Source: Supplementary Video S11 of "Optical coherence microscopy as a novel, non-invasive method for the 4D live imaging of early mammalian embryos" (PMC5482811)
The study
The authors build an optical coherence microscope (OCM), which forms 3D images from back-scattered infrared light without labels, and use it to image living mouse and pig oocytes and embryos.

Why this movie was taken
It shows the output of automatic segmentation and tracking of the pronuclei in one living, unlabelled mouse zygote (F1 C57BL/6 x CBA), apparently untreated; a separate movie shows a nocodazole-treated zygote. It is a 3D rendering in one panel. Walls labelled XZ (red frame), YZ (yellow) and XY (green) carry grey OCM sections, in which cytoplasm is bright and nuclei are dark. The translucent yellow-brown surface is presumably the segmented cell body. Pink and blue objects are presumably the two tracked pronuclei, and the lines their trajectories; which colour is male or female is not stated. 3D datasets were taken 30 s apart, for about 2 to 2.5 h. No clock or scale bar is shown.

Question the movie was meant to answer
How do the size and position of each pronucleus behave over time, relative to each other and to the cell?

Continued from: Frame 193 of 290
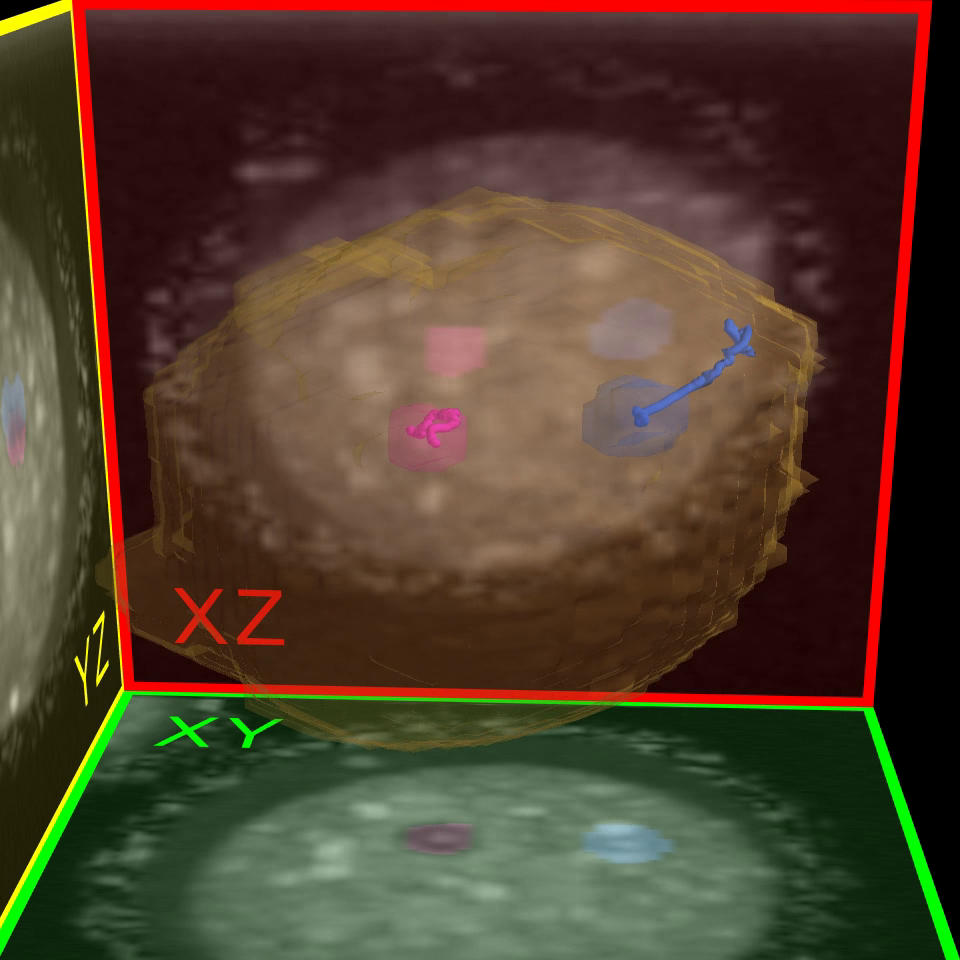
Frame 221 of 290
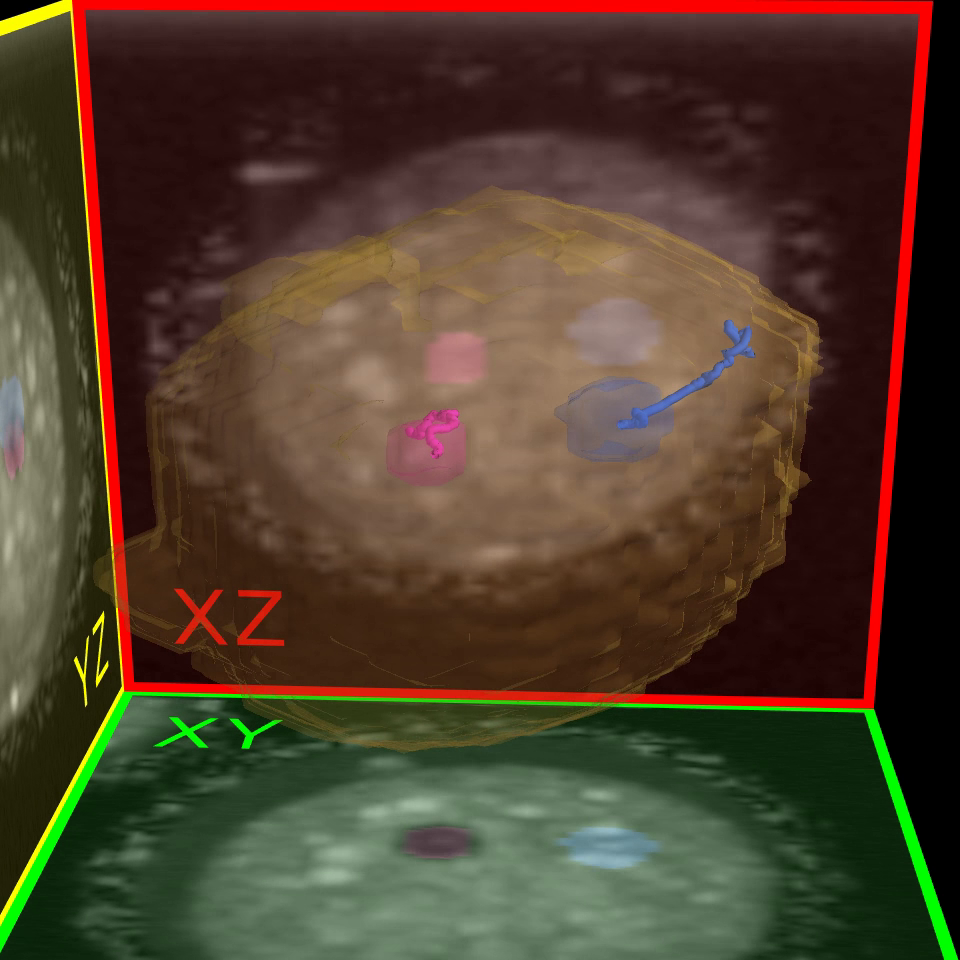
The male pronucleus resumes its inward movement over these 14 min, ending a long stall. Its partner-facing edge advances in two sampling-sized steps, its cortical edge draws in gradually, and the path lengthens visibly in the last third. In the companion sections the nucleus starts to move about five minutes into the interval and then advances smoothly, nearly 3 µm in all. That is about 0.3 µm/min at first, roughly a quarter of the speed of the earlier run, and it goes on growing, to about 14 µm across. A slow phase deep in the cell, after a fast one near the cortex, is what microtubule- and dynein-dependent transport gives in other mouse zygotes (PMC7864974), though nothing here shows the motor. The pointed leading tip is probably a detection fault.

The inner pronucleus travels just under 2 µm, toward the cell's middle depth and slightly away from the nearby surface. Its upper and lower edges move together, so this is real movement. A bump toward its partner comes and goes and is noise. The different directions argue against whole-cell drift and suggest that each nucleus responds to its own centring forces. The sideways gap narrows, while their levels diverge slightly. In XY, a dark rim outside the inner nucleus's tracked patch suggests that its size is underestimated.

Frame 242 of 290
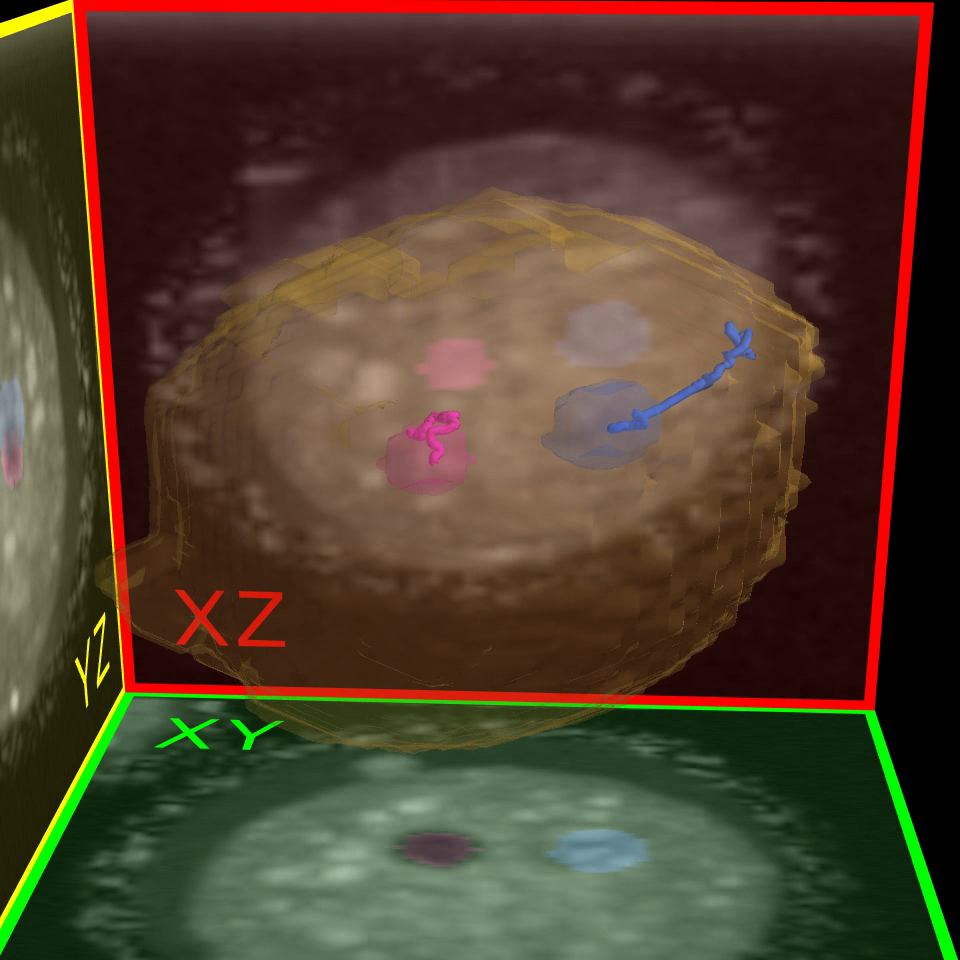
The male pronucleus keeps creeping toward its partner, a slow continuation of the restart. Over these 10.5 min its edges shift in small steps set by the sampling of the dataset, but the dark nucleus in the companion sections moves smoothly by about 2 µm, and the path gains a short length. It also grows slightly, by about half a micrometre in diameter, far less than it travels. This is net travel at about 0.2 µm/min, consistent with weak pulling, possibly by dynein. The pointed tip at its front disappears and later reappears, supporting my view that such tips are detection faults.

The inner pronucleus moves by a similar amount but in another direction: mostly away from the nearby cell surface and toward the interior, along the line of sight here, with a smaller shift toward the cell's middle depth that shows as the longer path. Late spikes on both its flanks are too abrupt to be growth; they may be partial capture of the dark rim noted earlier. Its sideways position holds, so the male closes the gap in this view while both nuclei move inward, and their difference in level remains.

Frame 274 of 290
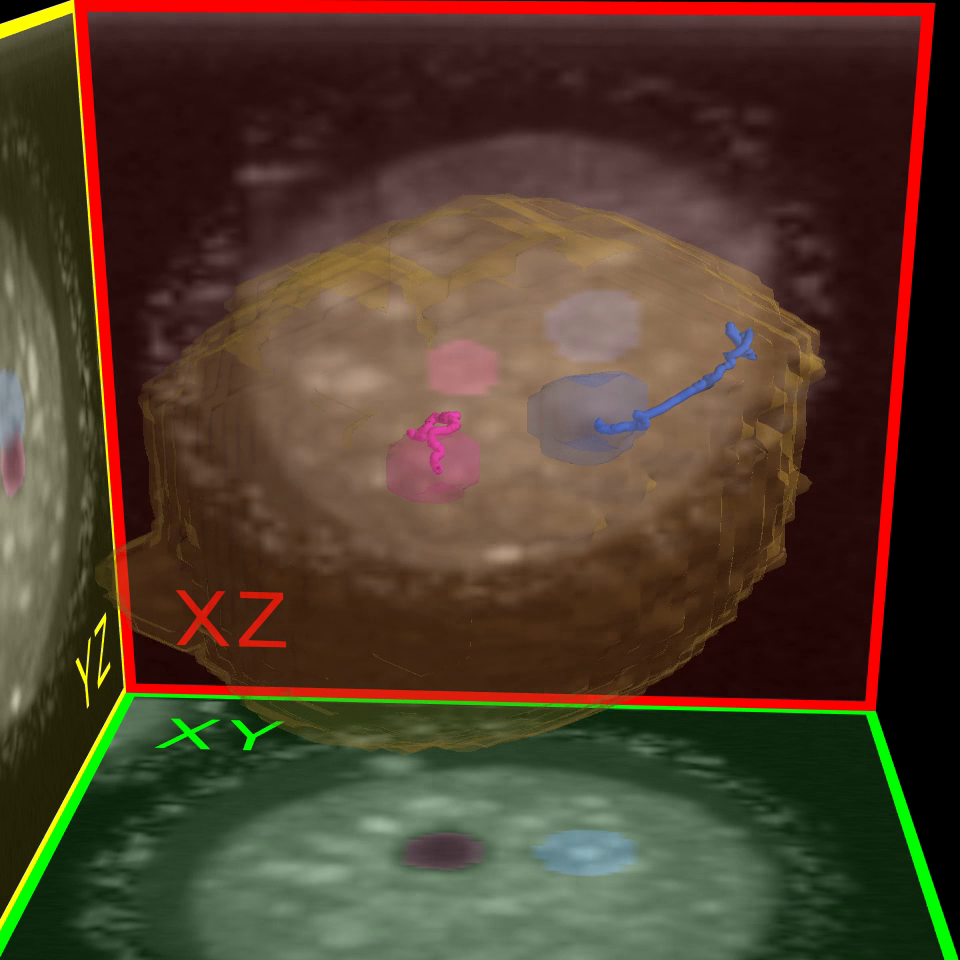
The male pronucleus continues its slow inward creep over these 16 min and also rises away from its partner's level. Its cortical edge draws in first and its partner-facing edge advances later, but each shift is about one sampling step of the dataset. The nucleus itself, in the companion sections, moves smoothly: about 2 µm toward its partner and nearly 2 µm upward in depth. The staggered edges are therefore a digitising effect and say nothing about rear and front of a deforming nucleus. The path lengthens, so this is movement as well as swelling; the nucleus is now about 15.4 µm across.

The inner pronucleus's outline widens by roughly 15% in one step on its partner-facing side midway through and keeps that width. The step is again the sampling limit, but the growth behind it is real and gradual: the dark nucleus goes from about 11.9 to 12.8 µm, as continuing nuclear import would give. It also sinks by about 1 µm. The sideways gap narrows, but YZ shows their levels diverging as one rises and the other sinks, so each nucleus seems to be positioned separately rather than drawn straight to the other.

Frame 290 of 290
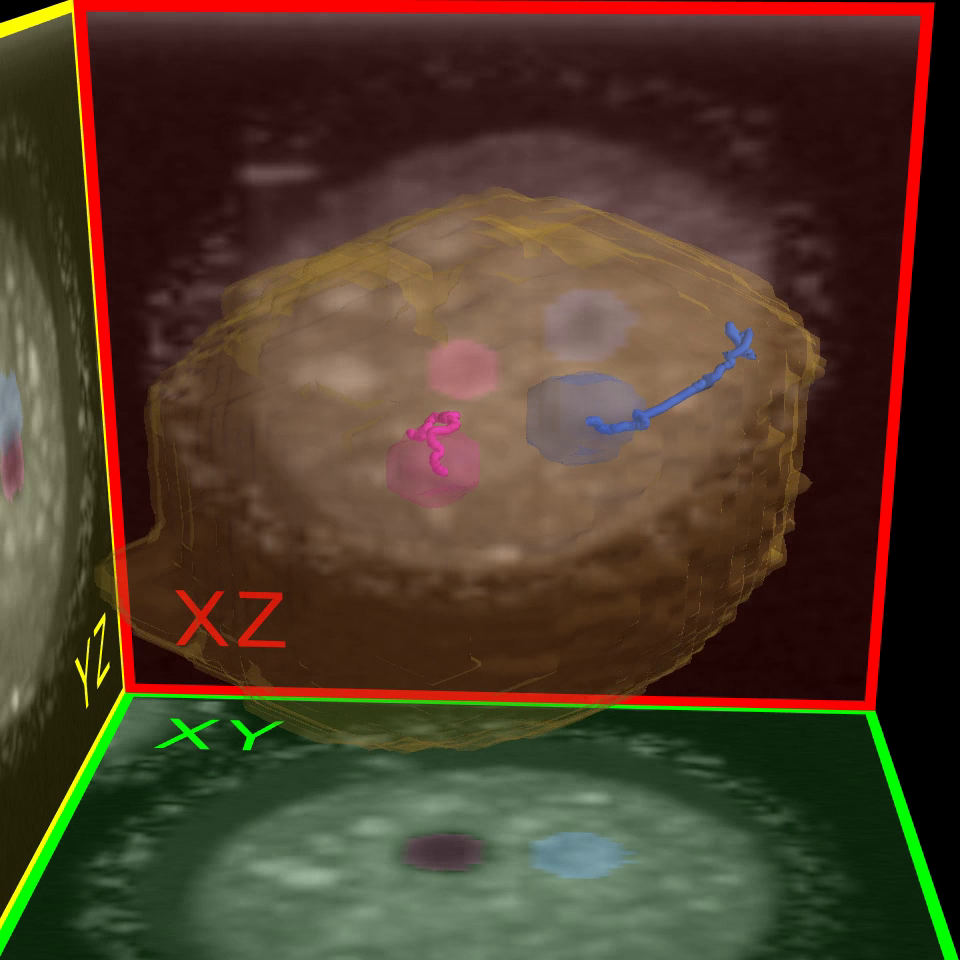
The two pronuclei end the movie still intact and separate, with only slight creep over these last 8 min. The male travels about 1.5 µm: its cortical edge draws in slightly, its partner-facing edge barely advances, and its path gains a short hook. A dark patch appears within its XZ outline about 4 min in and persists, as if this weakly scattering nucleus is moving or swelling into that plane.

The inner pronucleus keeps its place to within about half a micrometre; its brief bump toward its partner vanishes, so it is noise. In XZ and XY, tracked patches cover bright cytoplasm as well as dark nuclei. They are probably projections of the same objects, so I was wrong to treat agreement among walls as independent confirmation; the dark nuclei in the companion sections give that check. There the pronuclei end about 15.4 µm (male) and 13 µm (female) across, with centres about 23 µm apart and a gap of cytoplasm between them.

Overall, the male supplied most of the approach, in a fast run and a later creep, while the female moved steadily away from the cell surface, mostly along the line of sight. That fits individual centring of each nucleus, possibly actin-driven near the cortex and dynein-driven deeper in.

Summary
This mouse zygote keeps its two parental genomes in separate pronuclei, which swell and move inward before the first mitosis. A companion recording of the same zygote labels the cortical pronucleus male and the inner one female, and its bright-field view and scale bar (cell about 89 µm wide) help to read this rendering. At the start, the male lies beside a protruding fertilisation cone and the female at the end of a dark strand running to the polar-body side, probably the spindle remnant. For roughly the first 35 min much of the apparent motion is unstable segmentation, but the cone flattens, fastest near 18–22 min. The male then edges inward, and from about 49 to 59 min it is launched some 11 µm, at about 1 µm/min. It nearly stops for about 40 min, then creeps about 8 µm more by the end at about 145 min. The female moves more evenly, about 17 µm from 22 min onward, mostly away from the nearby surface and along the line of sight, with one sideways retreat at 70–80 min. Both grow and stay intact and separate. A fast phase near the cortex and a slow one deeper in match the actin-then-microtubule sequence known in mouse (PMC7864974). No motor or filament was visible.

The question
Largely answered with the companion sections. Position: the male supplies most of the approach (frames 78–118 and 204–290), but the female also centres, from roughly 28–30 to about 13 µm from the cell centre; the male ends about 21 µm away. Centre-to-centre distance halves, from about 47 µm (frame 44) to 23 µm. Their levels first converge, to about 2 µm apart near frame 120–140, then separate again to about 9 µm. Size: once the male is fully enclosed (frame 118), both dark nuclei grow smoothly, the male from about 10.7 to 15.4 µm across and the female from 10.4 to 13 µm, roughly a threefold and a twofold gain in volume. The tracked outlines in this rendering are less reliable: they jump in sampling-sized steps and fail near the cortex (frames 20–36, 93–97 and 105).

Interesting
First, the male's run coincides with the last trace of the fertilisation cone, trails a poorly scattering wedge open to the cell edge, and stops once that wedge closes. This suggests a push confined to the cortex, as reported for actin assembled behind the male. I am sure of the pattern, fairly sure of the interpretation. Imaging labelled actin and cortical membrane during the run, with formin or Spire inhibition, would test it.

Second, the pronuclei converge sideways while separating in level, and the female moves inward even while backing away from its stalled partner. Each may be centred by the cell rather than attracted to the other. Confidence is moderate. Removing one pronucleus, or comparing dynein inhibition, would test it. In the companion nocodazole-treated zygote the pronuclei also grow and their markers come only somewhat closer (about 36 to 27 µm), but one cell with a different starting layout is a weak control.

Third, the male keeps swelling at a steady pace while it is parked, so growth does not depend on travel. Confidence is fairly high for this cell. Blocking nuclear import or migration separately would show whether a larger nucleus moves differently.

